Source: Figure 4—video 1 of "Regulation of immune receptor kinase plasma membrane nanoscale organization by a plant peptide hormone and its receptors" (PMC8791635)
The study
The authors use live imaging, biochemistry and immune assays in Arabidopsis thaliana to study how the peptide hormone RALF23 and its receptors relate to immune receptor kinases at the plasma membrane. FLS2 is the receptor for bacterial flagellin.

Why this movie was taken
It compares FLS2-GFP at the surface of cotyledon epidermal cells of 5-day-old wild-type (Col-0) seedlings without (left, "Col-0") and with (right, "Col-0+RALF23") the peptide. The paper gives 1 µM RALF23 for these experiments, with imaging 2–30 min after treatment. FLS2-GFP is driven by its own promoter and shown in greyscale; bright spots are FLS2-GFP particles. Imaging is by variable angle total internal reflection fluorescence microscopy at 5 frames per second; the printed clock runs from 0.0 to 19.8 s. Scale bar 2 µm. Red lines are present in the last frame but not the first; the caption does not explain them, but they are probably single-particle tracks, as the paper tracked particles with TrackMate.

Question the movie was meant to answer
How do FLS2-GFP particles behave at the plasma membrane with and without RALF23, and is there any difference?

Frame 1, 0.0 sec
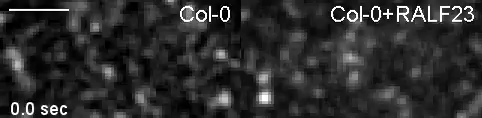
FLS2 is a receptor kinase that spans the plasma membrane of these cotyledon epidermal cells. Its outer leucine-rich repeats bind bacterial flagellin, which pulls in the co-receptor BAK1 and starts immune signalling through the kinase domains. No flagellin treatment is mentioned here, so this is probably the resting receptor. Earlier work found FLS2 in small, fairly immobile membrane clusters (nanodomains), held in part by the cell wall. RALF23 is sensed by FERONIA with its partner LLG1; FERONIA helps FLS2 and BAK1 assemble, and RALF23 weakens that support. The movie asks whether the peptide also changes how FLS2 moves within the membrane.

In both cells FLS2-GFP is unevenly distributed, with discrete particles of unequal brightness over a dimmer, mottled signal. The brighter particles probably hold several receptors, though each spot is close to the optical resolution limit, so its apparent width is not the cluster's true size. Some lie close together, such as the bright pair in the RALF23-treated cell. The treated cell has already had the peptide for 2–30 minutes, so clock zero is not the start of its response. Receptors still form particles with RALF23 present; one frame cannot show whether they move differently.

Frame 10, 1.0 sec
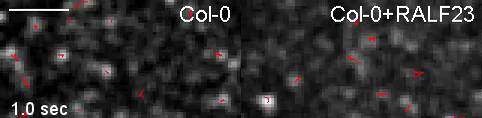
FLS2 stays confined over this first second in both cells: the brightest particles hold their places, and their lines, which lengthen frame by frame as expected of tracks, fold back within roughly 0.2-0.4 µm. This suits receptors hindered by the cell wall, neighbouring proteins or membrane domains. Some of the wobble is localisation error, largest for dim particles, so the slightly longer tracks with RALF23 are not yet evidence of faster diffusion.

The particle population also turns over. In the treated cell, the upper member of the bright pair loses most of its signal by 0.4 s and reaches background by 0.6 s, while its partner persists. It dims in place rather than sliding into its neighbour, which argues against merging; bleaching, dispersal of its receptors or departure from the thin illuminated layer could each explain it. In the untreated cell, one particle brightens and another dims, so turnover is not unique to RALF23.

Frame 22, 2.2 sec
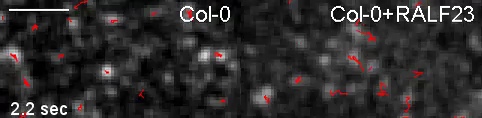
FLS2 in the two cells is beginning to differ in how far it wanders. In the untreated cell, receptors stay confined: even particles followed throughout mostly retrace about 0.2-0.3 µm. With RALF23, several paths of dim particles now span roughly 0.5-0.7 µm, and one drifts steadily sideways. The diagonal path near the centre is less convincing, because it bridges two receptor particles that have been visible side by side since 1.0 s. One stays put while the other shifts by about 0.3 µm by 2.2 s, so the tracker has probably linked them, although the second does seem to move. If the wandering is real, RALF23 sensing through FERONIA may be loosening what holds FLS2 in its nanodomains, perhaps its contacts with the wall or with partner proteins.

The effect is not uniform. The brightest treated particle stays near its site while dimming and broadening, and at 1.8 s a second, dimmer spot is visible about 0.4 µm from it, so this site probably holds more than one FLS2 cluster.

Turnover continues without the peptide: one untreated particle fades within about 0.4 s, and another stays bright until 2.0 s, then nearly vanishes by the next frame. Such an abrupt loss in place suits bleaching or blinking of a few GFPs better than gradual dispersal, but does not exclude departure from the membrane.

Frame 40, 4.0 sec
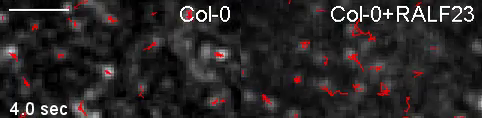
With RALF23, the brightest FLS2 site loses much of its light and resolves into two particles. It flares again at 2.8 s, stretches sideways at 3.0 s, and by 3.4 s shows two dimmer particles about 0.5 µm apart, which are roughly 0.7 µm apart by 3.8-4.0 s. Total signal there roughly halves between 3.2 and 3.4 s, so the bright particle did not simply divide and keep its receptors. A second spot had already shown briefly at 1.8 s, so two neighbouring clusters, revealed as the brighter one bleached, blinked or lost receptors, fit at least as well as one nanodomain coming apart.

Other treated particles keep exploring, with two paths now spanning about 0.9 µm, although the last extension of one is a single jump that may be a linking error. Some treated receptors remain tightly confined, so the mobility is mixed.

Without the peptide, the bright receptors mostly retrace the same small areas, though one dim particle reaches about 0.4 µm. Beside a steady partner, one particle flares for a single frame at 2.2 s and is back near its earlier level by 2.4 s. So brief a gain in place suits GFP blinking or slight axial movement better than lasting recruitment of receptors.

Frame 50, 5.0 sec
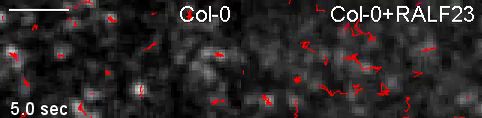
FLS2 in the untreated cell changes in amount at fixed sites more than it changes place. One bright particle loses most of its signal between 3.8 and 4.4 s and stays dim where it was, fitting stepwise bleaching of a few GFPs, a long dark state or departure of receptors. A neighbour about 1.2 µm away, already tracked but dim, brightens sharply between 4.2 and 4.4 s and stays bright to 5.0 s. Bleaching cannot explain that gain; local receptor recruitment, GFP recovering from a dark state or membrane moving closer to the cover glass could. No particle visibly travels between the two sites.

With RALF23, displacement remains more prominent. One receptor particle that had kept to a compact area makes an excursion, widening its path to roughly 0.5 µm, so confinement can be temporary. Another path lengthens sideways, and a newly tracked particle covers about 0.5 µm, whereas one compact path barely grows. Weaker tethering in only some nanodomains would fit, but these particles are dim and two neighbouring paths now touch, so linking errors remain possible.

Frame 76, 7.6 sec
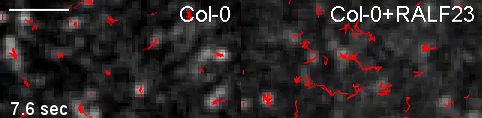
FLS2 with RALF23 now shows both wandering and confinement, sometimes along one path. The right-hand treated particle, whose path had stretched sideways to about 0.5 µm, brightens by 6.6 s and mostly retraces one end of that path, as if it had been held again. Another fills in an area about 0.5 µm across without escaping, and the steady lower-left one stays within about 0.4 µm. RALF23 may thus loosen or enlarge confinement rather than free the receptors. New short paths appear, but the longest old ones barely grow; they now record past movement, probably of particles no longer followed.

Without the peptide, receptors remain at fixed sites. At the left edge, signal strengthens just beyond a tracked particle by 5.4 s and persists, while the track extends only about 0.15 µm, suggesting an unresolved neighbouring cluster rather than travel. A dim particle nearby almost vanishes at 6.6 s and returns by 7.2 s at nearly the same place, which bleaching alone cannot explain; blinking or receptor exchange could.

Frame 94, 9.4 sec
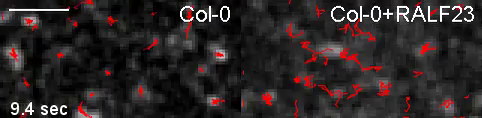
FLS2 without the peptide can also make excursions: a newly tracked untreated particle covers roughly 0.4-0.5 µm by 8.2 s. Wild-type receptors are therefore not simply fixed, although so rapid a displacement could be a linking error. Most stay confined, with changes in signal at fixed sites. In the upper left, one particle nearly vanishes at 8.2 s, reappears by 8.4 s, dims again and is bright at 9.4 s, all within about 0.35 µm. Such repeated recovery in place suits blinking or slight axial movement of a retained cluster better than bleaching; receptor exchange remains possible.

With RALF23, receptors keep exploring, and several paths gain new branches. Near the centre, diffuse signal gathers into an elongated patch by 9.4 s as a path extends across it. This could be a moving particle, or two unresolved ones joined by the tracker. The lower-left particle remains confined, so RALF23 probably shifts the balance between held and mobile receptors rather than releasing all of them.

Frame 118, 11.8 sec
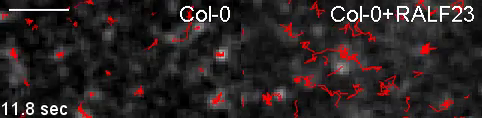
FLS2 with RALF23 can leave a site where it had long been held. The lower-left receptor particle, which I had called confined, moves in small steps from 9.4 s and reaches a neighbouring spot about 0.4 µm away by 10.6 s, where it brightens and stays to 11.8 s. It is visible in every frame of the shift, with no lasting signal left behind, so escape followed by renewed holding fits better than a tracker jumping between two fixed clusters. Near the centre, the elongated patch breaks up, re-forms and is gone by 10.8 s, while a new particle travels about 0.5 µm in one direction from 11.0 s and brightens by 11.8 s. Both fit weaker tethering.

Without the peptide, most receptors still retrace small areas. The left-edge particle keeps its place until 11.6 s, then fades by 11.8 s, leaving dim signal beside it. One lower-right particle stretches its path to about 0.4 µm, and a dim one suddenly extends by about 0.5 µm, possibly a linking error. The difference therefore remains one of degree.

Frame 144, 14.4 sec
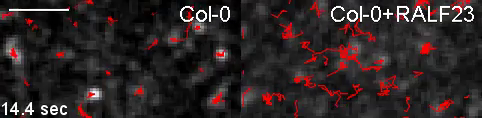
FLS2 without the peptide keeps changing in signal at fixed sites. The left-edge particle that had faded at 11.8 s stays dim at 12.0-12.2 s and is bright again by 12.4 s in nearly the same place, so its fading was not permanent loss by bleaching or endocytosis. While it is dim, a neighbouring spot about 0.45 µm away becomes the brighter of the two. Receptors may have hopped there and back, or two fixed clusters may be blinking or exchanging receptors independently. Lower in the cell, a dim, already tracked particle doubles in brightness in one frame, between 14.2 and 14.4 s, with no particle seen travelling in. Receptor recruitment, GFP recovery from a dark state or vesicle delivery are possible. The bright right-hand particle remains within about 0.3 µm throughout.

With RALF23, the lower-left particle stays in its new neighbouring spot until 13.0 s and is gone by 13.2 s, which suits renewed confinement after a shift. The lower-right one persists inside the roughly 0.8 µm it had already covered, and a new path covers about 0.5 µm near the top. Most older paths barely grow, so RALF23 still appears to widen confinement in some nanodomains rather than abolish it.

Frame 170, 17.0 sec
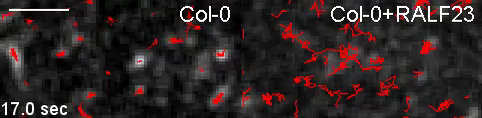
FLS2 without the peptide keeps appearing and disappearing at fixed sites. The lower receptor particle that brightened at 14.4 s stays bright until 15.2 s, drops sharply by 15.6 s and is nearly gone by 16.6 s, without leaving its spot. A gain lasting only about a second makes lasting vesicle delivery there less likely; blinking, brief clustering or slight axial movement fits better. About 2 µm away, another particle emerges from faint signal at 16.0 s and is bright by 17.0 s. No particle crosses the gap, so these are probably independent events. Other untreated receptors, such as the bright right-hand one, barely extend their paths.

With RALF23, the upper-left path gains a branch of roughly 0.4 µm toward the centre, although its particle is too dim to exclude false linking. Right of centre, a receptor particle fills in an area about 0.4 µm across, and the compact upper-right one barely spreads. Wider but still limited exploration remains the best reading.

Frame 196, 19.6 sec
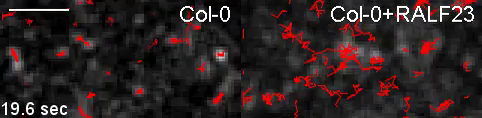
FLS2 in the untreated cell stays mostly confined to the end, while its signal keeps turning over in place. The particle that was bright at 17.0 s has lost most of its signal by 17.4 s and is nearly gone at 17.8 s, with none seen travelling away. Like the earlier brief flash, this suits blinking, short-lived clustering or slight axial movement. At the left edge, the spot about 0.45 µm from the original one is now usually the brighter of the two, as neighbouring FLS2 sites gain and lose signal. The bright right-hand receptor persists within about 0.3 µm, but an upper-left particle extends its path to roughly 0.5 µm after 18.6 s, so untreated receptors also make excursions.

With RALF23, receptors add steps around already wide paths, and a newly tracked particle at the right covers about 0.3-0.4 µm from 18.2 s. Detectable particles there have thinned to less than half their starting number, mostly during the first half of the movie, against a loss of about a quarter without the peptide. Bleaching could explain this; dispersal or uptake of receptors is possible but not shown. Across these two cells, RALF23 seems to widen FLS2 movement, possibly by weakening FERONIA-dependent nanodomain organisation. False linking of dim neighbours may exaggerate the difference, and the movie does not show the mechanism or the effect on signalling.

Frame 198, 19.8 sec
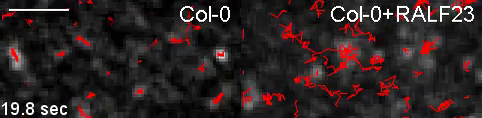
FLS2 shows no clear change in behaviour over this last 0.2 s, a single frame interval. In the untreated cell, the left-edge and bright right-hand receptor particles hold their sites and their paths do not visibly grow, as expected for receptors kept in confined nanodomains. With RALF23, the wide paths also barely change. Several treated particles look somewhat brighter, including one left of centre and one at the lower left, but this is within frame-to-frame flicker and does not reverse the thinning seen over the whole movie.

The accumulated paths leave the same picture: mostly compact without the peptide, more often extended with it. RALF23 thus probably loosens FLS2 confinement, plausibly through FERONIA, without abolishing it. This rests on one small membrane area per condition, so the difference needs diffusion measurements across many cells, and loss of FERONIA would test the proposed route.

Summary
FLS2 is a plasma-membrane receptor kinase that detects bacterial flagellin and signals with BAK1. FERONIA and LLG1 sense RALF23; in other work, FERONIA supports flagellin-induced FLS2-BAK1 assembly and RALF23 inhibits it [PMC12034098]. No flagellin treatment is mentioned, so these receptors are probably resting.

In the untreated cell, most FLS2-GFP particles stayed within about 0.2-0.4 µm, including the bright right-hand one. Their signal changed more than their place: the left-edge particle faded at 11.8 s and was back by 12.4 s, and a lower one flashed at 14.4 s. A few paths reached about 0.5 µm.

With RALF23, paths were already wider by 2.2 s and several spanned 0.5-0.9 µm by 4.0 s, although some bridged neighbouring particles. The brightest site lost light and resolved into two particles at 3.0-4.0 s, and a long-confined particle moved about 0.4 µm to a neighbouring spot between 9.4 and 10.6 s. Other particles stayed compact, so confinement looked loosened rather than lost. All this occurred during an established exposure, not at its onset.

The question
Partly answered. FLS2 particles were mostly confined without RALF23 and explored wider areas with it. Re-tracked independently of the drawn paths, the median squared displacement over 0.6 s is about 0.003-0.006 µm² without the peptide, no more than for stationary test spots, and about 0.03 µm² with it. Stationary spots of similar brightness in the treated background give only about 0.004 µm², so poorer localisation of dim particles cannot account for the difference. Linking of flickering neighbours still could enlarge it.

The main caution is variation between cells. The untreated wild-type cell of a companion movie gives about 0.013-0.019 µm², well above the one here, so part of the contrast may be cell-to-cell difference. In the companion *fer-4* movie, receptors are already mobile (0.011-0.017 µm²) and reach about 0.02 µm² with RALF23: a smaller rise, compatible with a role for FERONIA but no proof. Detectable treated particles fell by more than half, but that untreated companion cell lost as many, so bleaching may suffice. With one small membrane area per condition, the movie supports greater FLS2 mobility but cannot establish its size, its dependence on FERONIA or its effect on immunity.

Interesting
1. Untreated FLS2 signal disappears and returns at the same site (left edge, 11.8-12.4 s), while a spot 0.45 µm away becomes the brighter of the two. Receptors may hop between neighbouring sites, a lasting scaffold may exchange them, or GFP may blink. The recovery is clear, its cause is not. Imaging fixed cells, a second fluorophore on FLS2 and a membrane marker would separate these.

2. The brightest RALF23-treated site resolves into two particles 0.5-0.7 µm apart (3.0-4.0 s) as its total light roughly halves. The peptide might destabilise FLS2 clusters, but a second spot was already visible at 1.8 s, so two unresolved neighbours are at least as likely. Confidence in a true split is low. Split and merge rates, measured by faster super-resolution tracking with and without RALF23, would test it.

3. A treated particle held for about 9 s moves about 0.4 µm in visible steps (9.4-10.6 s), then stays put until 13.0 s. FLS2 may hop between neighbouring confinement zones. Confidence is moderate, because the particle is seen throughout the move, but it is one event. RALF peptides also bind wall pectin and LRX proteins [PMC12527185], so the wall is an alternative route to FERONIA signalling. Sparse photoconvertible labelling in wild type and *fer* mutants, plus wall-loosened cells, could test hopping and what sets the barriers.

